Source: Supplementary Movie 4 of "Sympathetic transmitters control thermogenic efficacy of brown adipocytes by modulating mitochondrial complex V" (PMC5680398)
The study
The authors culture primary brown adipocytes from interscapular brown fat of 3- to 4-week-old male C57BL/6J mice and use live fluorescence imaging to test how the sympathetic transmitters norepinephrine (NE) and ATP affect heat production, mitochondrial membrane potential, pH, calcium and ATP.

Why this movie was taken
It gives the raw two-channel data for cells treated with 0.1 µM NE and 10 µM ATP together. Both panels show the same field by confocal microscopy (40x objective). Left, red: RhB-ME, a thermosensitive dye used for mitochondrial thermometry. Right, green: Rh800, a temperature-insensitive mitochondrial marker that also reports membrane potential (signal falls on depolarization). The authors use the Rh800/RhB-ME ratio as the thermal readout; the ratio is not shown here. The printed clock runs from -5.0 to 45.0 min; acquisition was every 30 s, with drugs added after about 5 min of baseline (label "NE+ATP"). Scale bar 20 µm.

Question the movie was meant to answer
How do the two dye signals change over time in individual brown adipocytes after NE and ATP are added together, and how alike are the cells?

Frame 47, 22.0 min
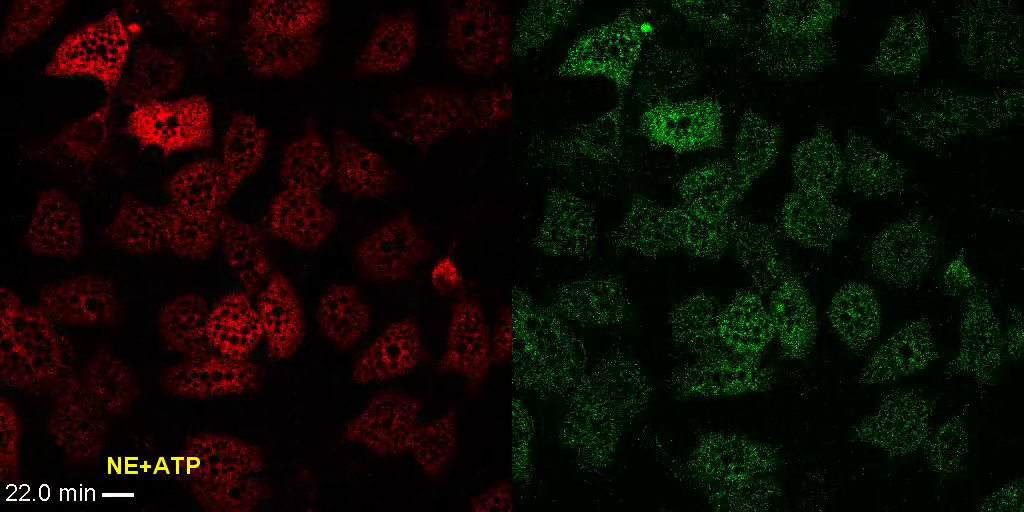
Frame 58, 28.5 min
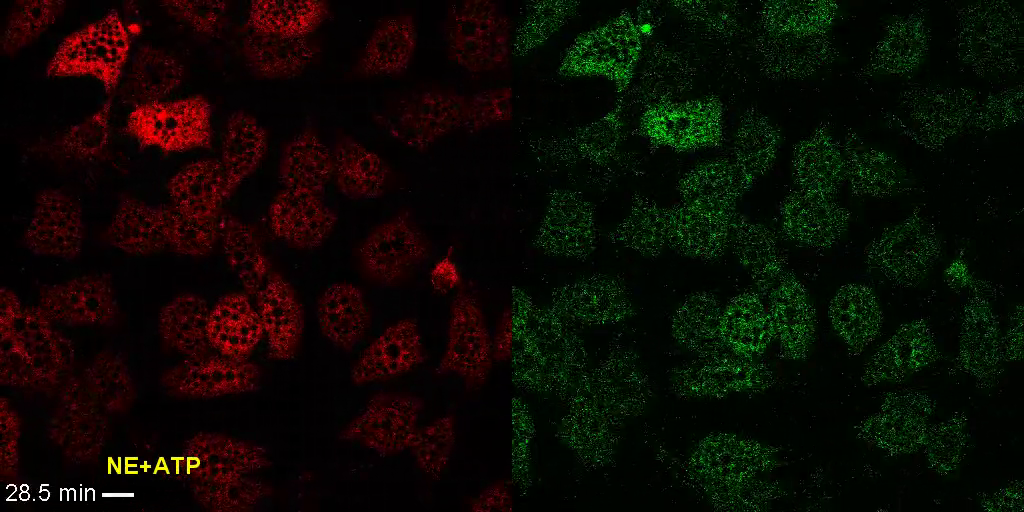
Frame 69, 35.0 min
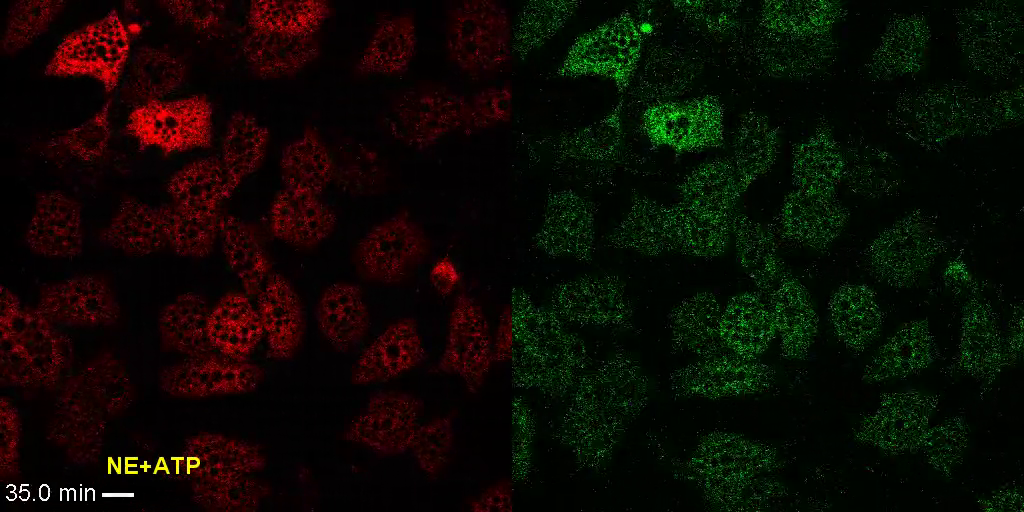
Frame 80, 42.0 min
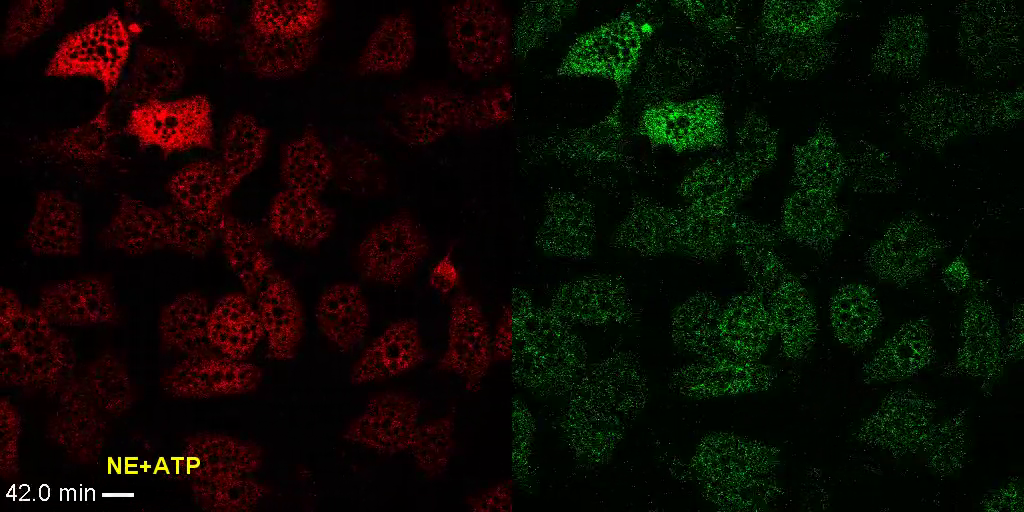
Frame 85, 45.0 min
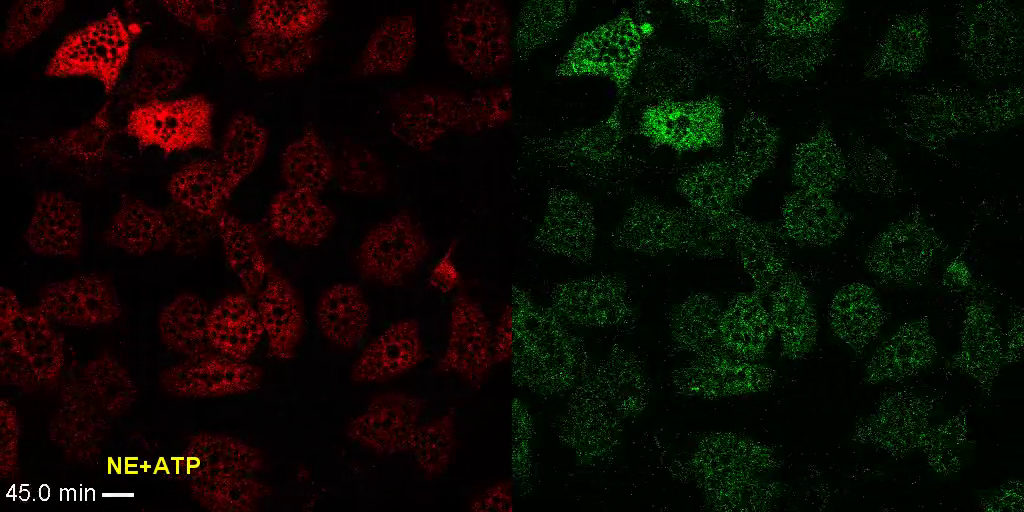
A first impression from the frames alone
Late, all-or-none loss of both dyes in one adipocept cell while its touching neighbours keep theirs. Seen: about half an hour after NE+ATP, this brown adipocyte fades from about 30 min and is almost dark in RhB-ME by 33 min. Rh800 also falls strongly, and neither dye visibly returns by 45 min. The touching pair stays level. Known: both dyes are cations held by mitochondrial potential, and warming should spare Rh800. Inference: the mitochondria of the whole cell probably depolarized together, through a permeability pore, proton leak exceeding respiration, loss of fuel, or early cell death. A long latency followed by a fast switch suggests a threshold rather than a graded drug response. Phototoxicity is a serious alternative because no untreated dye recording is available.

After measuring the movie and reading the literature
Some brown fat cells lose mitochondrial dye late
About half an hour after norepinephrine plus ATP, one brown fat cell lost most of two mitochondrial dyes within about five minutes while touching cells kept theirs, and a second cell in the same field began the same loss at about 41 minutes; the cause was not tested.

First, what could not be tested: there is no vehicle dye film, no membrane-integrity dye, no transmitted-light view or z-stack of this field. The cause is open.

The event itself is real. The tapered brown adipocyte beside the upper-central pair holds about half its starting RhB-ME and about 0.9 of its Rh800 until 29 min after NE+ATP. RhB-ME then falls to about 0.19 by 33 min and Rh800 to about 0.39 by 34 min, with no return by 45 min. Each dye loses about two thirds of what was left. The touching pair stays level or rises slightly, and drift is absent. The whole cell fades at nearly one time, with no resolved wave. 'All-or-none' overstates it: a residual remains and the cell had already stepped down once.

The count is two cells in one field. The second begins at about 41 min and is still falling at the end. The NE-only film has no exact match among 28 cells. It does have five whose first two-dye fall starts after 10 min, two of them after 20 min, against eleven that fall by about 10 min. The two latest look intact in transmitted light, but their falls are slower or incomplete, and none is a second step.

Loss of two mitochondrial cations by the same factor is best read as depolarization, not lasting warming. Whether this is a late form of the NE-evoked depolarization is about even. Against it, both late NE+ATP cells had already responded, the target fell deeper than any other region, its dye had gathered near the nucleus first, and the two dyes did not leave in exact step. Injury from imaging or early death is the main rival. A pore or a threshold is neither shown nor excluded.

The paper reports depolarizing and hyperpolarizing populations and does not discuss late switching. Figure 3d carries a low trace stepping down at about 31-34 min, though by much less than I measure. Figure 1d has high traces dropping at about 26-28 min. The ratio movie shows the target only briefly warm during the fall, so unequal dye release may look like a short heat signal.

Rapid whole-cell depolarization in some NE-treated brown adipocytes is known (PMC3983686). What remains new is small: a late second step in two cells.

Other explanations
1. Phototoxic permeability transition or early death, about 30%. For: late, deep, not reversed by 45 min, perinuclear gathering first. Against: lowest laser power in the methods; two late NE-only cells keep normal DIC form, but DIC is not available for the cells in question. Cannot be excluded.

2. Fuel or ATP exhaustion with complex V no longer holding the potential, about 12%; it could also be the trigger of the leading reading. For: the paper reports NE lowers cytoplasmic ATP and that with oligomycin most cells depolarize. Against: no ATP signal in these cells.

3. Height, retraction or focus change, about 5%. Against: largest pinhole in the methods, no drift, steady neighbours, outline remains as a dim residual. For: within-cell sharpness falls 0.35 to 0.25. No z-stack.

4. Bleaching or display artefact, about 1%. Against: neighbours level in the same frames.

5. Warming alone: rejected as the main cause, because Rh800 fell by nearly the same factor. Brief warming during the fall cannot be separated from unequal dye release.

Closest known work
Nearest: PMC3983686 (Wikstrom 2014, passages opened). Live primary brown adipocytes lose TMRE across the whole cell after NE (with or without fatty acid), not all cells respond, the change takes minutes and spreads from one pole at 12 um/min. Same: rapid whole-cell loss in some cells only. Left as new: a second, late step at about 30 and 41 min after an earlier RhB-ME step, without a resolved wave, in 2 cells. I read passages, not the whole paper.

PMC5719795 (passages opened): same dyes; 69 of 118 NE cells respond; solvent control given as a mean ratio. No late collapse in the passages read.

PMC9449420 (passages opened): two MMP populations with CL316,243, uniform depolarization with CCCP. No late switch in the passages read.

PMC4244163 (abstract only): photo-induced pore opening in TMRM-stained myotubes; supports the phototoxic rival.

PMC11535227 (abstract only): IF1 and reverse ATP synthase potential in brown fat; possible mechanism only.

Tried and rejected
- Directional wave: plane fit R2 0.04 in cell 28; 0.32 over a 0.5 min span in the lower-23 cell. 30 s sampling limits this.
- Dye handed to touching neighbours: cell 26 rises 12% in RhB-ME, but non-touching cell 33 also rises 12%; not supported.
- Global focus or drift change: none.
- Unique event: rejected, a second cell falls from about 41 min.
- The late NE-only falls as the same event: not established (single-step, slower or incomplete).
- Searches 24, 25, 26, 33, 34 found no report of a late second collapse after NE and ATP; titles and abstracts only.

